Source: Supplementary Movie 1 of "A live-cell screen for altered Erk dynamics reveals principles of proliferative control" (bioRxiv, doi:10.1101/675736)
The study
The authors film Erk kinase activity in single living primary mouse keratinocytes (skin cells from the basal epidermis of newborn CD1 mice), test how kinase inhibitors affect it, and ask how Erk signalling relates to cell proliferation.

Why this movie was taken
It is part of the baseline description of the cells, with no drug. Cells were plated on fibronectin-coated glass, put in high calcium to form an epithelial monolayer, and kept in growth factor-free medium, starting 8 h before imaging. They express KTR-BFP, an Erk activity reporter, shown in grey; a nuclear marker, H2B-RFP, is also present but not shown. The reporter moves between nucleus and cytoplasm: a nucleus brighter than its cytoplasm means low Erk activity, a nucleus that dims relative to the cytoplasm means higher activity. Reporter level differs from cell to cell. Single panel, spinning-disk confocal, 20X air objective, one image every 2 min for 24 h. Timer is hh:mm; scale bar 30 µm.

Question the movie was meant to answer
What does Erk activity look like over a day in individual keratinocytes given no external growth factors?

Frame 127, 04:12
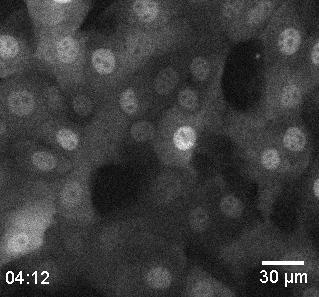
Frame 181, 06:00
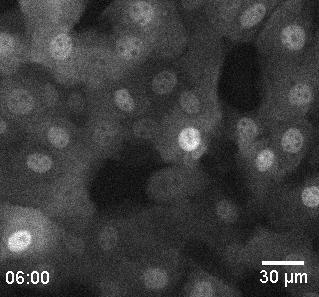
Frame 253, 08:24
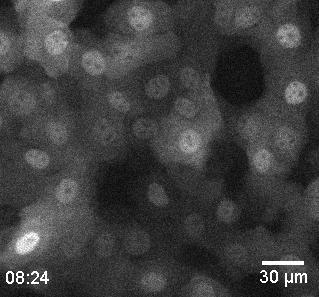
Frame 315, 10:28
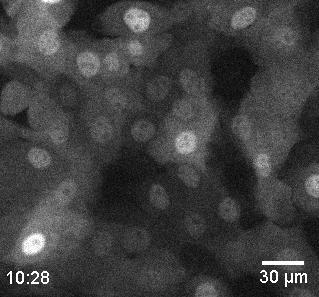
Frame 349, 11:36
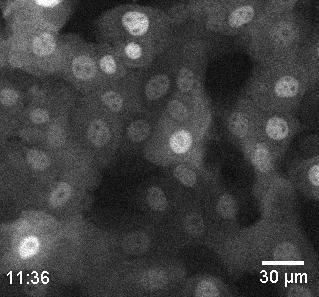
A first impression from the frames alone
Weak nuclear KTR before all three visible divisions. Each mother has a faint or indistinct nucleus in sampled frames before it cleaves. The cell below the central one does so around 04:48-05:28 (cleft by 06:24-06:32), the upper-left mother at 08:12-08:56 (cleavage 09:48-09:52), and the far-left mother at 08:12-09:36 (cleavage 10:20-10:24). Some of these frames fall well before the ordinary duration of nuclear envelope breakdown, so they may show a long or clustered G2 Erk episode. This is the one place where the movie could touch the proliferation question. Alternatives are that dim cells are hard to read, that ordinary pulses happened to be sampled, or that mitotic kinases phosphorylate the KTR late in G2, a known concern for kinase reporters. Three cells and sparse sampling make this a lead only.

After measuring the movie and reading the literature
Erk reporter leaves nucleus before cell division
Two of three dividing skin cells clearly lose the Erk reporter from the nucleus over the last one to two hours before the nucleus breaks down, and because two of three dividing cells under a drug that blocks most Erk pulses also push it out just before breakdown, a cell-division kinase acting on the reporter is a likelier but untested cause than an Erk burst.

What is missing first: no movie here has a MEK inhibitor, a Cdk1 inhibitor or a visible DNA marker, so the cause cannot be settled.

Keratinocytes here pulse: the reporter leaves the nucleus for some minutes and returns. The first reader noticed weak nuclei in all three cells that later divide, and wondered about a long Erk episode in G2.

Following each mother through every stored frame shows two things mixed together. Short dips that recover are ordinary pulses. Beneath them the level between pulses slides down: 1.65, 1.49, 1.20 over the last three hours before nuclear breakdown in the upper-left cell; 1.45, 1.32, 1.22 in the far-left cell; only 1.44, 1.41, 1.36 in the cell below the central one. Of 18 non-dividing nuclei at the same clock times, none fell as far as the first, one as far as the second, five as far as the third. So the observation holds in two of three mothers. In the third only the surrounding cytoplasm brightened, as rounding would cause. The upper-left nucleus becomes darker than its cytoplasm while round, about 45 minutes before breakdown.

The authors' drug movie offers a partial test. Lapatinib flattens most cells (12% against 55% with repeated deep dips). Two of three assessable dividing cells there still exported the reporter just before breakdown, one from 1.81 to 0.89, the other from 1.15 to 0.70. The third stayed nuclear until about nine minutes before. The second case lies in the first minutes of imaging, when inhibition may be incomplete. One cell that did not divide also lost nuclear contrast under lapatinib, so export there is not unique to mitosis. DMSO mothers, two of two, show the dark-nucleus stage.

The simplest account, about 0.65 likely, is a mitotic kinase such as Cdk1 acting on the reporter. That is inferred from published work: Cdk1 inhibition removes off-target Erk-KTR export in zebrafish, and a corrected reporter shows Erk dropping minutes before mitosis (PMC7615346). A real Erk rise independent of EGFR, and cell rounding, remain open.

The source paper does not align traces to division in the text searched or in Figs 2, 3, 6 and S2. Its per-cell activity is inverted nuclear KTR, so such a fall would be scored as Erk. Left as new is only a small keratinocyte example of a known reporter limitation.

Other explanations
1) A true G2 Erk episode. For: pulses continue in mothers; Erk bursts are linked to G2/M in mouse epidermis (PMC4337632); EGFR-independent or residual Erk under lapatinib is not excluded. Against: a graded baseline fall, not denser pulses; export in L3 about 2 h into lapatinib imaging. About 0.18.
2) Geometry: rounding thickens the cytoplasm and raises the ring. For: in A only the ring rises; rings also rise in B and C. Against: B, L2, L3 and the DMSO mothers have nuclei darker than cytoplasm while still round. Probably all of A and part of B and C; about 0.14 as the main cause.
3) Chance sampling of ordinary pulses: explains some single stills, and A cannot be told from it (5/18 controls). B (0/18) and C (1/18) are less easily explained, but n is 2.
4) Bleaching, scaling or focus: field mean does not fall, neighbours stay bright. Unlikely.

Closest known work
PMC7615346 (opened, passages read) is nearest. Same: Erk-KTR family, cytoplasmic shift not due to Erk, Cdk1 dependence shown with RO-3306, warning for proliferative tissue; it cites a Cdk1-dependent late-G2 rise in colorectal cancer cells (that study not found). Differs: zebrafish and fibroblasts. Its corrected reporter shows Erk activity FALLING 2-3 min before mitosis. What is left as new: only that a pre-division shift is visible in primary mouse keratinocytes (2 of 3 mothers here) and in 2 of 3 mothers under lapatinib.
PMC4337632 (opened): Erk bursts and G2/M in mouse epidermis by FRET; supports the rival.
PMC7395546 (opened): keratinocyte pulses and dividing probability; no pre-mitotic alignment in the passages found.
PMC9167624 (opened): Drosophila Erk-KTR; no pre-mitotic passage found.

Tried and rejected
48 automatic control tracks included cytoplasm and lost tracks; replaced by 18 chosen by eye, which is a judgement made after seeing the first result. The automatic count of nuclei below 1 in lapatinib (0 of 49) missed L3, so it is not used. An automatic dark-nucleus detector gave 107 groups in DMSO and 25 in lapatinib but picked up gaps between nuclei and did not list L2 or L3, so it failed its positive control and says nothing. Divisions in the main movie were looked for at 32-min spacing; a quick one could be missed. Movie S4 was too crowded at the spacing viewed.

